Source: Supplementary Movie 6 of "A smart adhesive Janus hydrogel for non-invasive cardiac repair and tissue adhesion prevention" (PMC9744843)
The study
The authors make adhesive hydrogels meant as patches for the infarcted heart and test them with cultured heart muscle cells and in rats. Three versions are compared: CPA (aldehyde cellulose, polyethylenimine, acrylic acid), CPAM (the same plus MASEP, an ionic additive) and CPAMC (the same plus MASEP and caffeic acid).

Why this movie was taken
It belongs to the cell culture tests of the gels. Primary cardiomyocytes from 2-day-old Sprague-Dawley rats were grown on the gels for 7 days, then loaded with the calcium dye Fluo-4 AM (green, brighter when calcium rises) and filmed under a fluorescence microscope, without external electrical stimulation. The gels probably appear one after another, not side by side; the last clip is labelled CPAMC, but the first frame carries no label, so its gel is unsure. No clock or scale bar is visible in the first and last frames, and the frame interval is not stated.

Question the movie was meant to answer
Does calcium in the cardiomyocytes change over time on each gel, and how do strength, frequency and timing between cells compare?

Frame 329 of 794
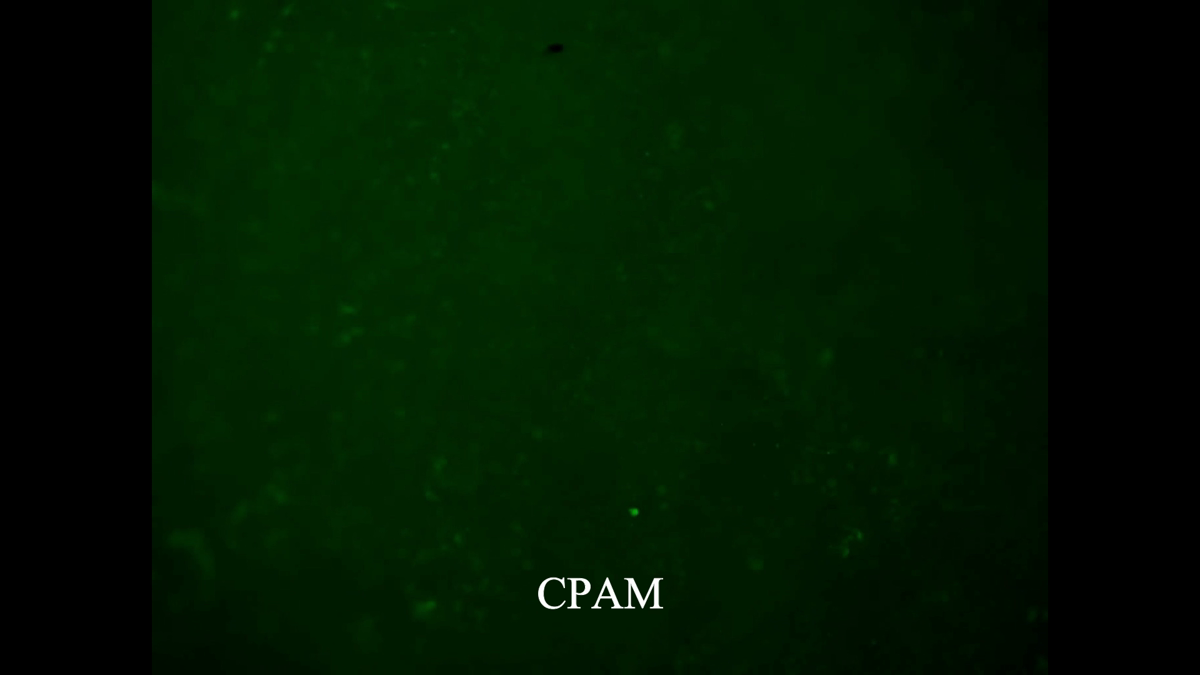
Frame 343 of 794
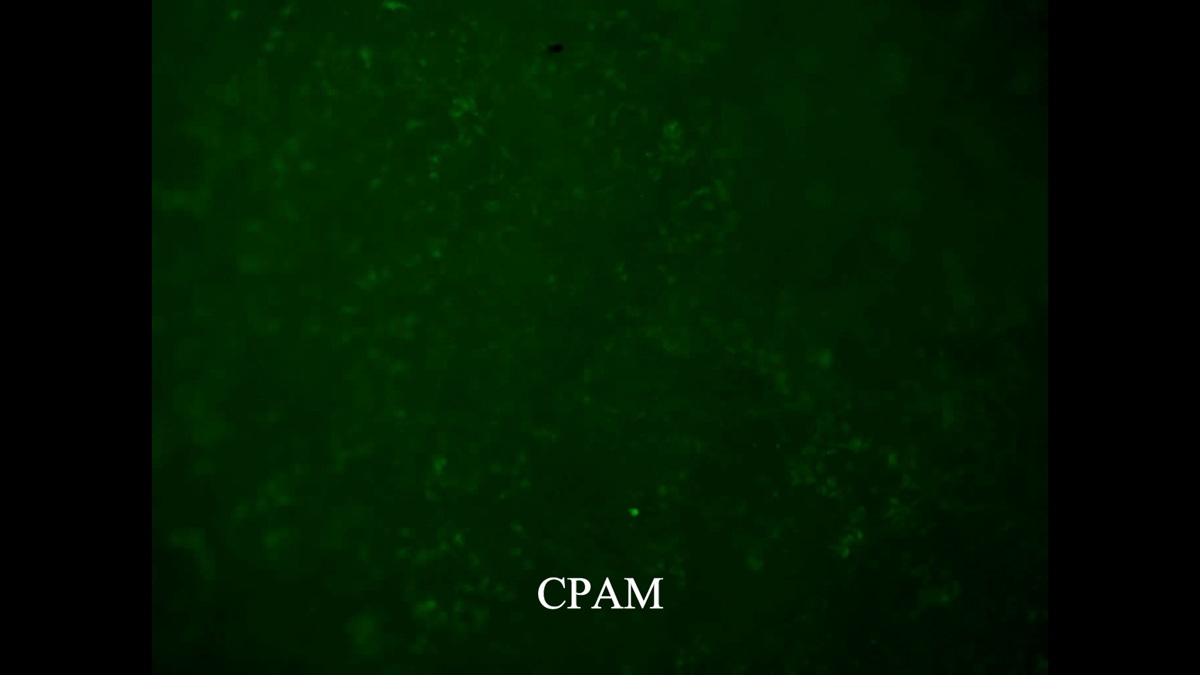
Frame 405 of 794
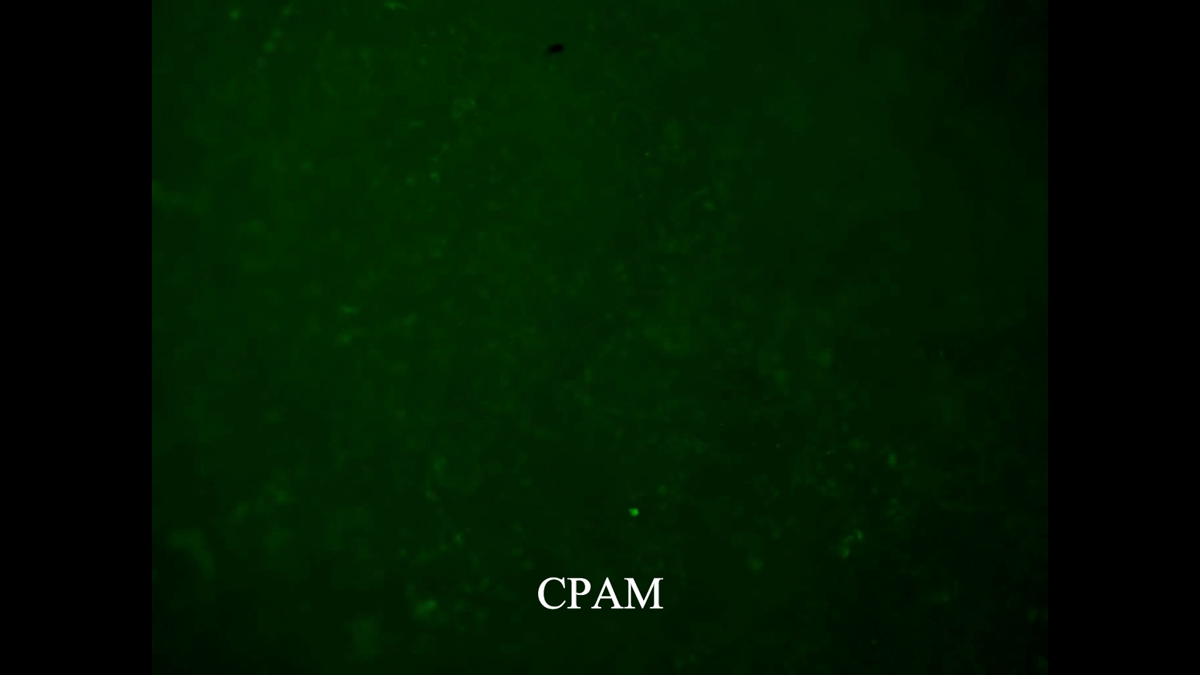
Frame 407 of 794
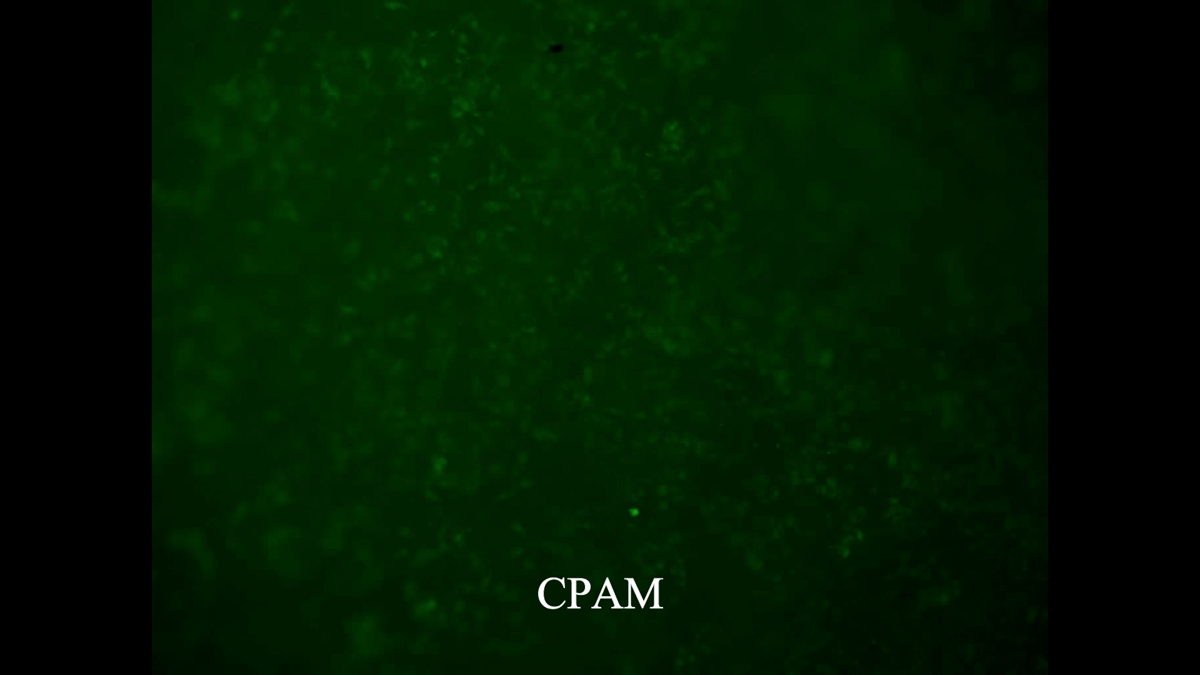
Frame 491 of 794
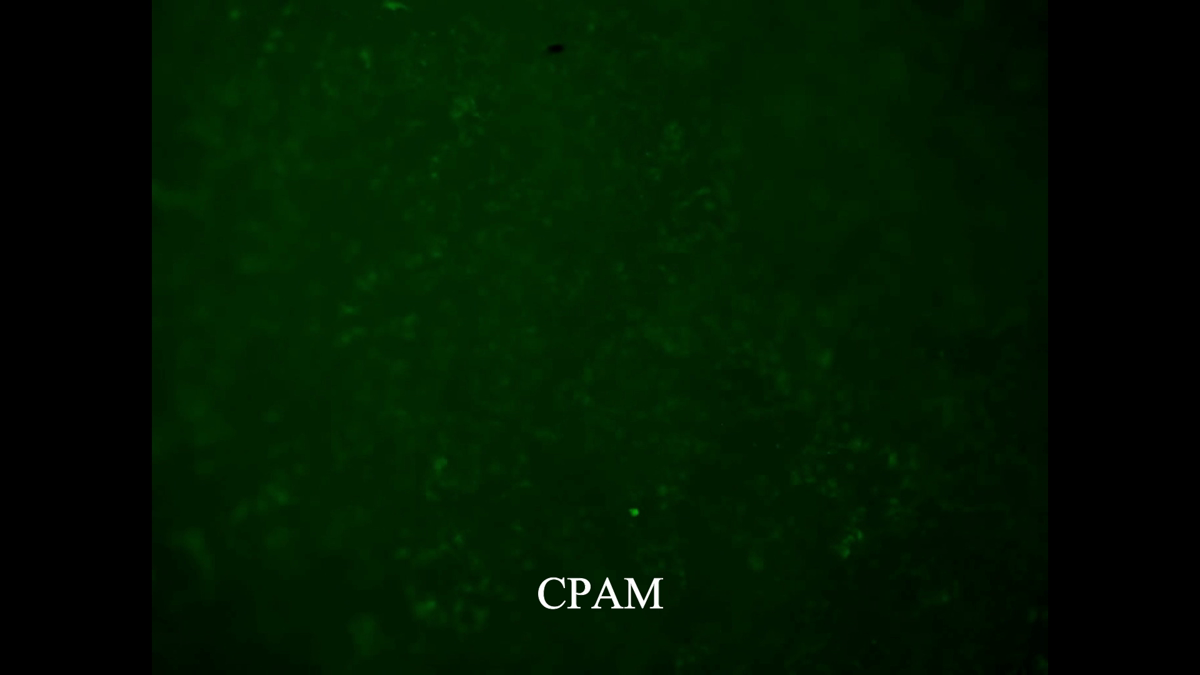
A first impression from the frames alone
An out-of-phase group is raised just before the beats that fill the upper left. Seen: this group is clearest about 30 frames after upstrokes 2, 4 and 6, while neighbours are fading (visible at 317 to 329, 405 and 491). The same timing puts its peaks about 8 to 14 frames before upstrokes 3, 5 and 7, the beats with the best upper left participation. The notes treated it as a delayed follower. The opposite reading, a local site that fires first and helps the next beat into the left side, fits the timing equally well. Against a simple pacemaker: the centre and lower field, not this group, led beat 3.

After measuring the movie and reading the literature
Two heart cells answer every second beat
In a sheet of rat heart cells beating on a gel, two neighbouring cells respond only to every second, weaker beat, so they still glow just before the next strong beat, and where that beat appears first gives no sign that they launch it.

Two limits come first. The pair cannot be silenced in a movie, so causation is untested. And the reader's locking test is undecided: the pair's delay from the preceding centre upstroke is 21, 17 and 13 frames, while its delay to the next upper-left upstroke is 27, 25 and 27. That leans against a follower, but rests on three events in a nearly regular rhythm.

The observation itself stands. Two neighbouring bright cells in the CPAM clip respond in 3 of 3 even beats and 0 of 4 odd beats. They are the two strongest even-beat responders among 489 sites; only two others pass the same strict test. Unfiltered intensities show the same humps. Their peaks fall 30-38 frames after upstrokes 2, 4 and 6 and about 4-10 before 3, 5 and 7. The odd beats do fill the upper left best, though beat 7 only slightly.

Where strong beats appear first does not support launching by the pair. Within 60 pixels of it, 1 of 9, 3 of 8 and 0 of 7 sites are among the earliest on beats 3, 5 and 7, against 212 of 467, 312 of 468 and 37 of 349 elsewhere. Across the field, sites nearer the pair fire slightly later. On beat 3 the centre, right and lower field light before the top strip and far upper left, while the pair fades.

On weak beats the pair is late. Of other responding sites, 331-336 of 387 precede it on beat 2, 341-347 of 394 on beat 4, but only 237-295 of 411 on beat 6. It is not the last: 33 of 279 other sites are on average at least as late. Its start ties or slightly leads the upper left. In the left half alone, beat 3 timing would also fit a very fast source at the pair, and many sites share the first frame. These points lower my confidence in a follower to about 0.7.

Seen: alternate-beat response, late timing, no early neighbours. Inferred: long refractoriness or weak coupling. A self-paced cell or a non-muscle cell remains possible; its slow rise does not decide this, since about a quarter of sites rise as slowly.

Fig. 5d shows three in-phase CPAM points, none on the pair by eye; the supplement has no calcium figure. Out-of-phase alternans islands are known in paced neonatal rat sheets (PMC4829862). What is left is one small spontaneous example on this gel.

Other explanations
1. The pair fires first and launches the strong beat. For: steady 27, 25, 27-frame lag; a fast source is not excluded by beat 3 left-half timing. Against: 1 of 9, 3 of 8, 0 of 7 near sites early; full-field trend opposite; pair fading. About 0.06.
2. Late left-side activity as a whole, pair included, conditions the next strong beat. For: the upper-left interval is 30 frames before each strong beat and 42, 42, 54 before the weak ones. Against: correlation only, no perturbation. About 0.1.
3. Independent slow oscillator or non-muscle cell. For: rise of 10-14 frames against field medians of about 6; variable raw decay (343-347, 425, 507-513). Against: slow rises are not special (87 of 359, 86 of 365, 85 of 381 sites take 10 frames or more; 17 of 279 in all three even beats); onset always falls in the even-beat window. About 0.12.
4. Filter or codec artefact. For: blocky frames, filter-made negative gaps. Against: raw bright discs repeat it. About 0.02.

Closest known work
Nearest, PMC4829862 (passages opened): neonatal rat ventricular monolayers and models with low connexin 43 or many myofibroblasts form islands of opposite alternans phase under high-frequency pacing. Same: out-of-phase islands in heterogeneous neonatal rat sheets. Differs: action potential duration, pacing, fibrosis model. Left as new: one two-cell calcium example in a spontaneously beating sheet on this gel.
PMC11458432 (passages opened): calcium alternans in tissue on soft hydrogel versus glass, including regions alternating out of phase. Same: calcium, hydrogel. Differs: stimulated, regional, alternating transient duration.
PMC4452796 (passages opened): spontaneous activity and non-uniform activation delay depend on substrate. Differs: no alternate-beat cells in passages read.
PMC3877395, PMC5655020, PMC3390356 (not opened; abstracts): discordant alternans generally.

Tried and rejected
Onset locking: undecided, n=3. Cross-correlation with centre and upper left: low broad peaks, extremes about 0.3-0.4 in size. Anti-correlated site counts in CPA and CPAMC: unusable because the filter creates negative dark gaps. Spread during the pair's plateau: 9, 10, 9 of 80 near sites against 38, 42, 81 of 378 far; no excess. First upper-left sites at 181-291 px: dropped as evidence, because first frames tie and cells within 60 px also reach 331, 407, 493. "Opposite to most of the field": withdrawn; 218 of 489 favour odd beats. Slow rise as a distinguishing mark: withdrawn. Best-source search placed beats 3, 5, 7 right or below, but best rho was only 0.18-0.35, so no origin is claimed.

